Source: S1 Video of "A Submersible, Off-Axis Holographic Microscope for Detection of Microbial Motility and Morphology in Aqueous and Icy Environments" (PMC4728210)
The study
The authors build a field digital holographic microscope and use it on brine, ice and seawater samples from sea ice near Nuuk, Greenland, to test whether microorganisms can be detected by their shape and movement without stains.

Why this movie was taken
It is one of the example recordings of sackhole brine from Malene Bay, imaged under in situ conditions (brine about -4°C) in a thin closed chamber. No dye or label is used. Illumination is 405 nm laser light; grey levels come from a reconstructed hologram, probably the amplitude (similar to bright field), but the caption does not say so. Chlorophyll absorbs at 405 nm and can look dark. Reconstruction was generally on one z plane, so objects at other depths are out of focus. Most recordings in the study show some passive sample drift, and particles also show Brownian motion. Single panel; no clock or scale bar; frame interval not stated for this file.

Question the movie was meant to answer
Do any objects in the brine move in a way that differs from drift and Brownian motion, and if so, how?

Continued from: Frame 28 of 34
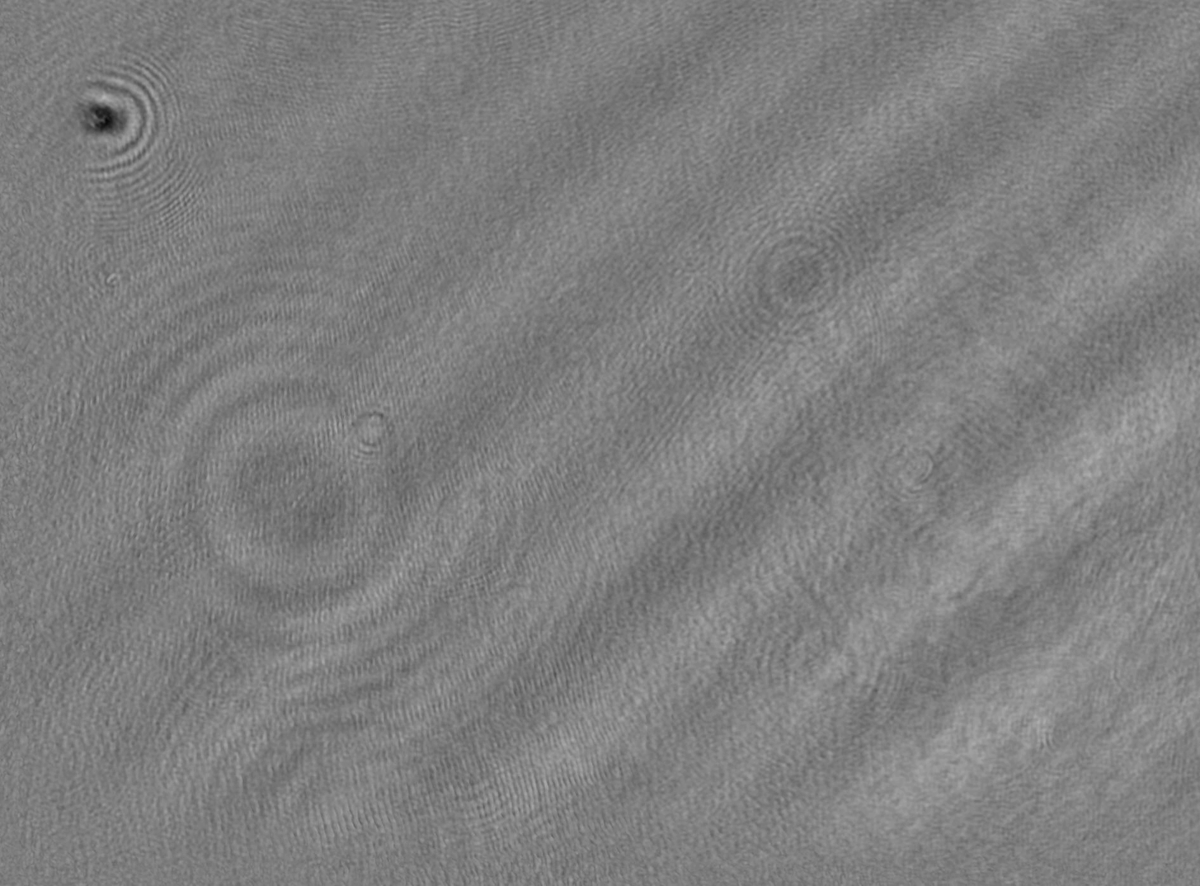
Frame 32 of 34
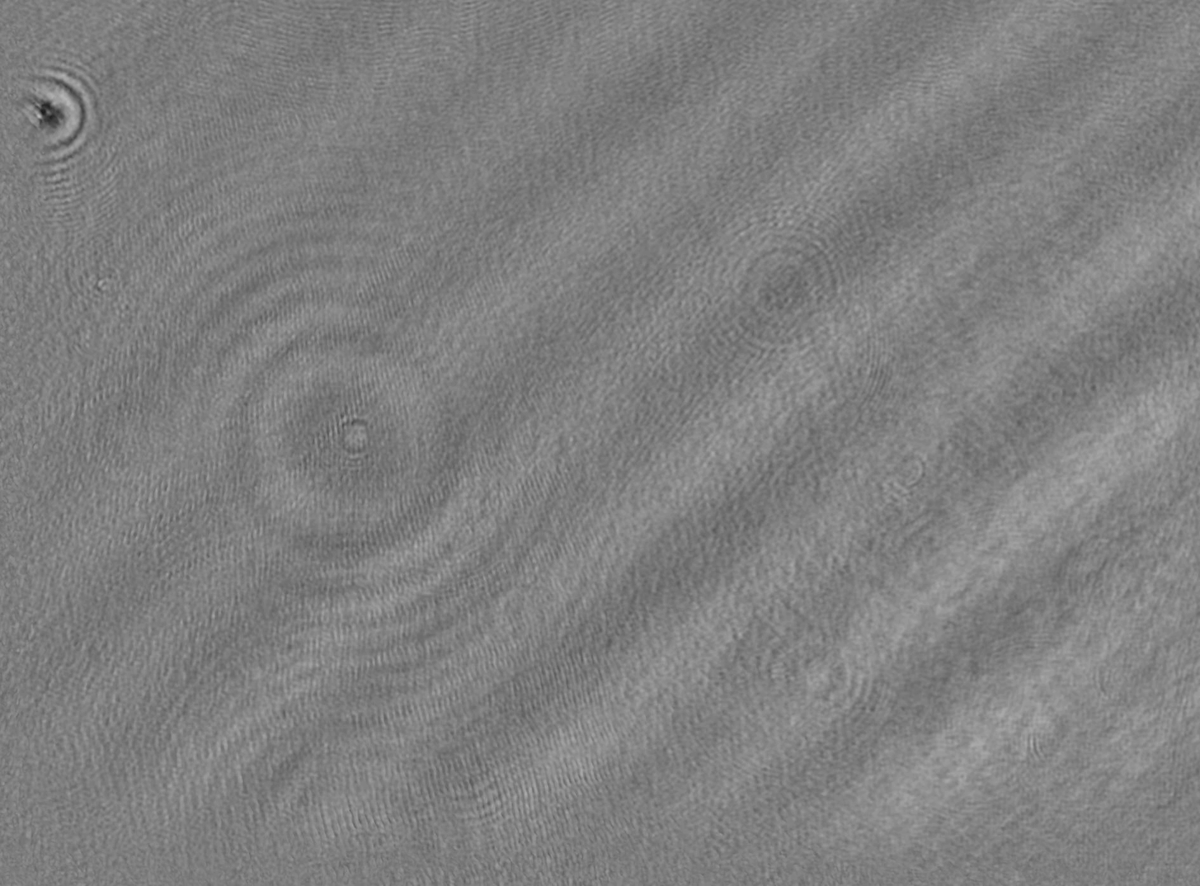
The large cell nearly stops, then swims off again on a new heading, which makes a real drop in thrust more likely than motion hidden in depth. After one more repeated frame, it makes two very short steps, the first slightly backward relative to its earlier climb, while the second body and the drifting particles keep moving. During this stall its body stays dark and elongated, nearly level, so it was probably not pointing straight toward or away from the viewer. It then jumps forward at close to its earlier speed along a flatter course, roughly matching the direction its body had swung to. Pause, reorientation and renewed swimming are hard to explain by settling or flow. In other flagellates, such as water-mould zoospores, a change in flagellar beat drops the speed, sometimes nearly to zero, and turns the cell before it speeds up again (PMC9068220); here that cause remains a guess. The paler, mottled profile after the restart probably comes from the field edge, since the cell looked equally pale when it entered at the opposite edge.

The second body continues steadily. Its rings now nearly centre on the small ringed body, which still only drifts, so the overlap shows no capture.

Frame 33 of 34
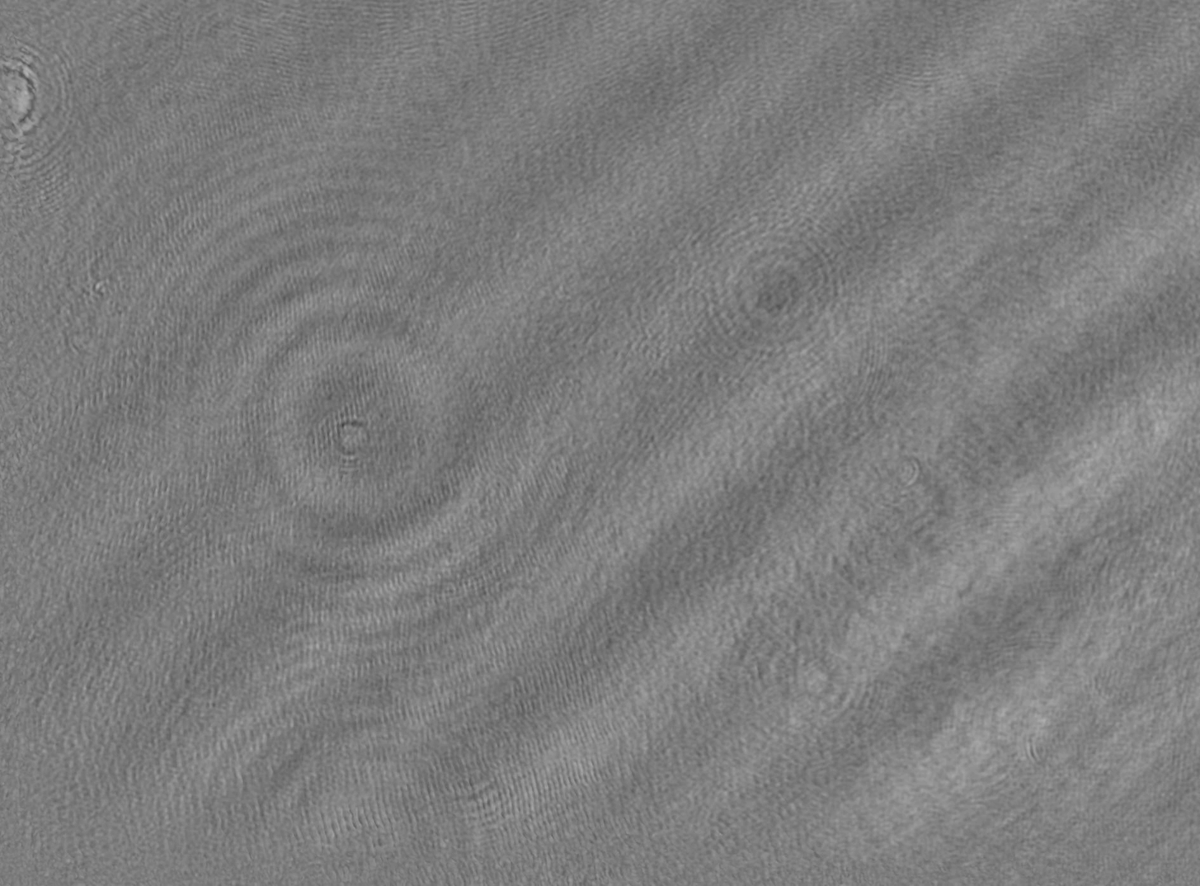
The large cell keeps swimming after its pause, probably at close to its recent pace and a little more steeply than in the step before, while the nearby speck and ringed bodies drift only about a tenth as far. The stall was therefore brief, and propulsion has held for two steps since, as expected of a cell that paused or changed its flagellar beat and then recovered. The cell is now leaving the field, its body cut by the edge, so its exact heading is uncertain and its new course cannot be followed.

Its dark interior has turned bright within a dark outline. This is probably an edge effect and not a change in the cell: at the start it was equally pale at the opposite edge and darkened only as it moved inward. The brightening therefore says little about rolling, depth or pigment, and whether the cell holds chlorophyll remains open.

The second body keeps moving against the drift: its ring centre has just passed the small ringed body, which still only drifts while their images overlap. The two crossed in projection, with no sign of contact.

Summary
Sea-ice brine is a salty liquid that stays fluid below zero, where cells must spend their own energy to move against drift. In frame 1 the brine holds a few small bodies at several depths and one large cell at the edge. From about frames 3 to 27 that cell swims across the field at nearly constant speed, slowing a little at the end; it moves roughly one body length per step and about ten times as fast as the drift. Its path bends between frames 7 and 18, then steepens again to about frame 26 while its long axis swings from step to step. This fits a wobble or shallow helix, probably driven by flagella, although none is resolved. Around frames 28 to 31 the cell nearly stops and its body swings; by frame 32 it moves off on a flatter course, and it is leaving at frame 33. A faint, defocused body moves against the drift from the start at about a fifth of the cell's speed, and from about frame 11 a second, brighter one crosses parallel to it at about 40%. The other bodies only drift, so the movie shows no motility in them. No contact or feeding was seen.

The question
Yes, clearly for one object. The large cell follows a persistent path far faster than the drift (compare frames 3, 7, 20 and 27), bends and wobbles (frames 7 to 26), then pauses and restarts on a new heading while particles keep drifting (frames 28 to 33). Brownian motion, settling or flow would not readily explain all of this. For the two defocused bodies the answer is open: they oppose the drift, but both move straight, at constant speed and in the same direction, one twice as fast as the other. A different flow at their depths, or settling, could do this, so they are not good evidence of motility. The specks and other ringed bodies show no independent movement. Species, propulsion and true speed cannot be read without a scale or frame interval.

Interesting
The cell stalls, swings and restarts (frames 28 to 33). This could be a change in flagellar beat that reorients it, as in some swimming zoospores (PMC9068220), perhaps in response to a stimulus. I am fairly sure of the stall, but not of its cause, and it happened only once. Tracking many cells in three dimensions at a higher frame rate, with imposed light or salt gradients, would test it.

The cell's interior is dark in mid-field but pale at both edges (frames 1 and 33), and its halo fades on the side facing the edge. The edge of the hologram probably explains this better than pigment or a change in depth. Chlorophyll fluorescence, with refocused and phase images from mid-field, would show whether the dark interior is pigment.

The fluid may not move as one layer. The passive bodies drift in a similar direction, but some go about twice as far as others, and the two most defocused moving bodies run parallel against them. Flow that varies, or even reverses, with depth is a simple explanation; my confidence is moderate. Depth-resolved tracking of killed cells or beads would map the flow and show whether it could carry those two bodies.

